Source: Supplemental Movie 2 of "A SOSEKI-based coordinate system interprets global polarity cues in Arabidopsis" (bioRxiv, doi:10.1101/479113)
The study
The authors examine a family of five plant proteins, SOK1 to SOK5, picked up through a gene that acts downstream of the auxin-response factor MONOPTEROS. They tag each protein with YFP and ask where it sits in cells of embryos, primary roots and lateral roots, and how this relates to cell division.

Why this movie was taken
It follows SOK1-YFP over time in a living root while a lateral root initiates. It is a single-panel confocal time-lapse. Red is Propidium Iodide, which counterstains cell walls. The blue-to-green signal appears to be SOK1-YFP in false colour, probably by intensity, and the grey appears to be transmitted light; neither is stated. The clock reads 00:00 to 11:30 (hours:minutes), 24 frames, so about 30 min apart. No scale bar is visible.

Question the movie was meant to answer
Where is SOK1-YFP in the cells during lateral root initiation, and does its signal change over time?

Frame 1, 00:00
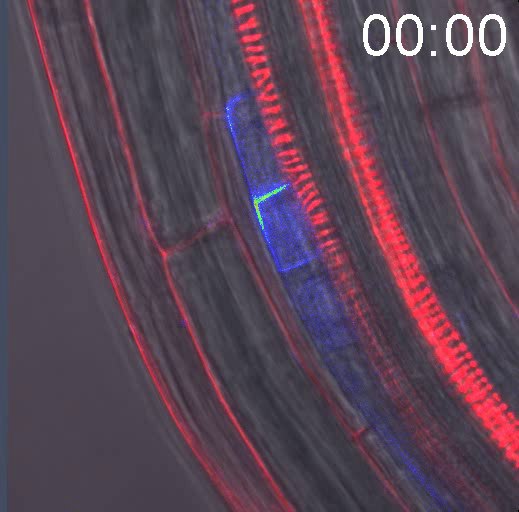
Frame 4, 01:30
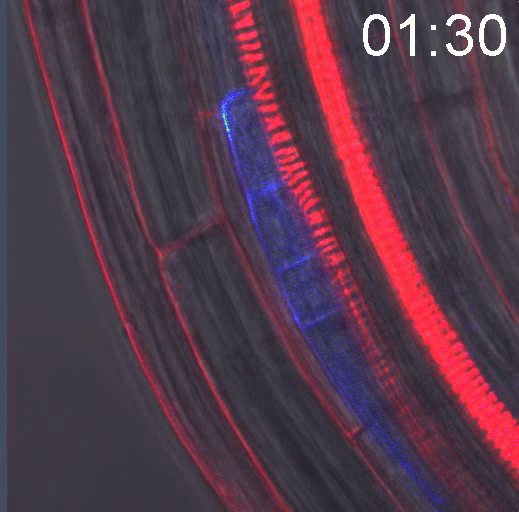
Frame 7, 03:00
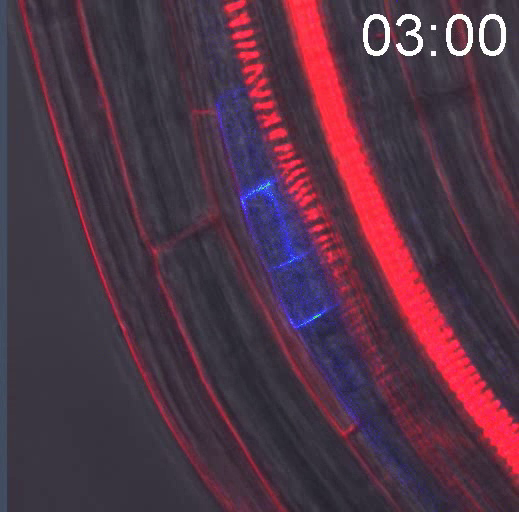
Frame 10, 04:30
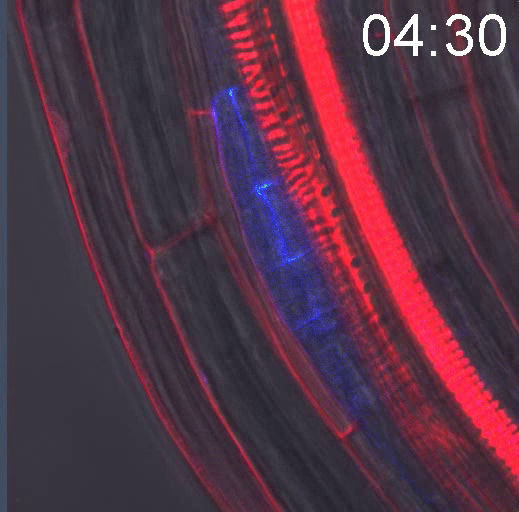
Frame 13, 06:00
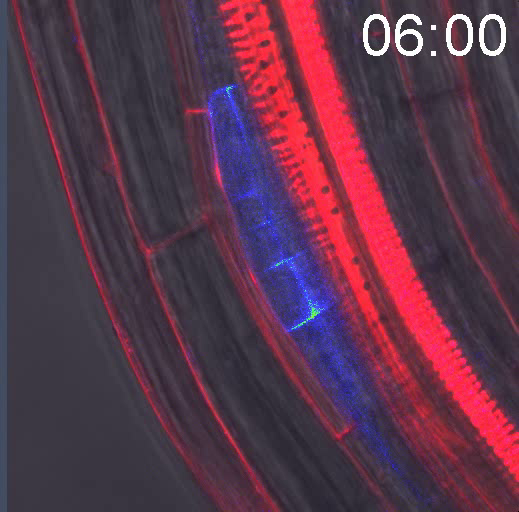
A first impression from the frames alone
The outer daughter sheds polar SOK1 about 1–1.5 hours before its inner sister in all three lineages. In the frames, the outer daughters lose their corner or end-wall SOK1 at about 04:30 (first cell), 06:30 (upper) and 07:30 (short). The inner daughters lose theirs at about 05:30, 08:00 and 08:30, so outer precedes inner by 1, 1.5 and 1 hour. The inner daughter is the narrower one when the boundary first appears. If loss reports a cell-cycle stage, the first layer-forming division sets unequal pace in the two sisters; the smaller inner cell may need longer to reach a division size, or the outer layer may receive more of a mitogenic signal. The consistent sign argues for a layer rule, although n is 3 and the first cell's inner loss is partial.

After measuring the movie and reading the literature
Outer daughter cells lose SOK1 before inner sisters
In one young side root, in 3 of 3 neighbouring pairs of outer and inner daughter cells, the outer daughter lost its cell-edge SOK1 protein 1 to 1.5 hours before its inner sister; new cross walls suggest that it also divided first, but that was seen for both sisters in only one pair.

When a lateral root starts, pericycle cells split parallel to the root surface into an outer and an inner layer. The first reader claimed that in three neighbouring cells the outer daughter then lost polar SOK1-YFP 1-1.5 h before its inner sister, and read this as unequal cell-cycle pace.

What could not be tested matters most. There is no nuclear marker, so division was not seen directly, and new walls were found in only 1 of 3 inner daughters. One measure, wall/cytoplasm ratio, fails to support the order in the short pair: inner first in 59% of shifted placements.

The order itself is seen in 3 of 3 pairs. Wall signal minus cytoplasm drops at f10 then f12 in the middle cell, f14 then f17 in the upper, f16 then f18 in the short, exactly the reader's frames. With 300 random shifts, raw wall signal gives outer first in 96, 100 and 100%. Single arms vanish while neighbours stay bright and the surroundings keep their sharpness. The weak spot is a general YFP dip at f17-18, when two of three inner losses occur; the short one is also incomplete.

Does loss mean division? A new cross wall followed loss by 1-1.5 h in 3 of 3 outer daughters (f13, f16, f19) and in the upper inner daughter (f20), 2 h after its outer sister's wall. The middle inner cell later lost boundary signal half by half, f21 then f22, suggesting that it had divided. The authors state that SOK1 vanishes at division and returns. Outer-first division is thus supported at both sisters in one pair, and inferred in two.

The cause is untested. Inner daughters are narrower in two lineages but nearly equal in the third, which still lags an hour. Volume and mitogen are unknown. Three pairs with one sign give p = 0.25. A second round in the middle lineage looks outer first, but three outer walls dim together at f18, so I do not count it.

The paper's Fig. 2P shows this movie only to 04:00, before these events; the text passages and Extended Fig. 4 give no sister order. The nearest paper opened, a review, says that the outer layer makes the next periclinal division before the inner, with short, uneven cycles. What remains new is an outer lead in the anticlinal division just after layering, in one primordium. Nuclear imaging in 3D every 5-10 min over many primordia would decide it; published lineage movies might already do so.

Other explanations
1. Chance order in three neighbours: about 35%. For: p = 0.25, one primordium, neighbours not independent. Against: one pair's walls also appear outer first.
2. Focal drift, bleaching or whole-cell dimming shapes the inner loss times: about 20%, mainly upper and short. For: dip at f17-18, ratio result for short, single plane. Against: single arms vanish while others stay, sharpness steady; upper inner gains a wall afterwards, which a focus dip would not explain.
3. Loss without division (turnover or relocation of an unstable protein): about 20% for the two inner cells without a scored wall. For: no wall there. Against: 4 of 4 scored walls follow a loss by 1-1.5 h; a faint inner wall could be missed.
4. Shared-wall attribution (middle top wall signal belongs to the upper cell): about 10%. Against: at f1 and f7-9 it wraps round the middle cell's own outer corner, and the upper outer cell keeps its own signal at f10.
These overlap and do not sum to one.

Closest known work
Nearest: PMC6433717, review of lateral root primordium morphogenesis (passages opened). After the two-layer stage the OUTER layer makes the second periclinal division and the inner layer the third; doubling times are short (2.7 to 4.9 h, Dubrovsky 2001; mean 7.1 h and central interphase 6.0 h, von Wangenheim 2016) and one layer later cycles more slowly (Goh 2016), all as cited there. Same: outer layer leads, cycles short and uneven. New here: outer lead in the anticlinal division between direct sisters right after layering, read by SOK1 loss, 3 of 3 pairs. The primary lineage papers were not found in the open search and may already contain this.
Source preprint 10.1101/479113 (passages, figures opened): same movie and loss at division; no sister order.
PMC7042713, SOSEKI polymerisation (passages opened): nothing on lateral-root timing found.

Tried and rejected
Focus or drift as sole cause: rejected for the middle and the outer losses, not for the inner losses at f17-18. Wall/cytoplasm ratio as a timing measure: unstable, and against the order in short; reported, not dropped. Walls in the red/transmitted picture: too faint. Inner walls rescored with tilt scanning: still none in middle or short; by-eye hints at f18-20 not counted. Second round as replication: not counted because of the shared f18 dip. Width ratio as predictor of lag: three points, short does not fit.

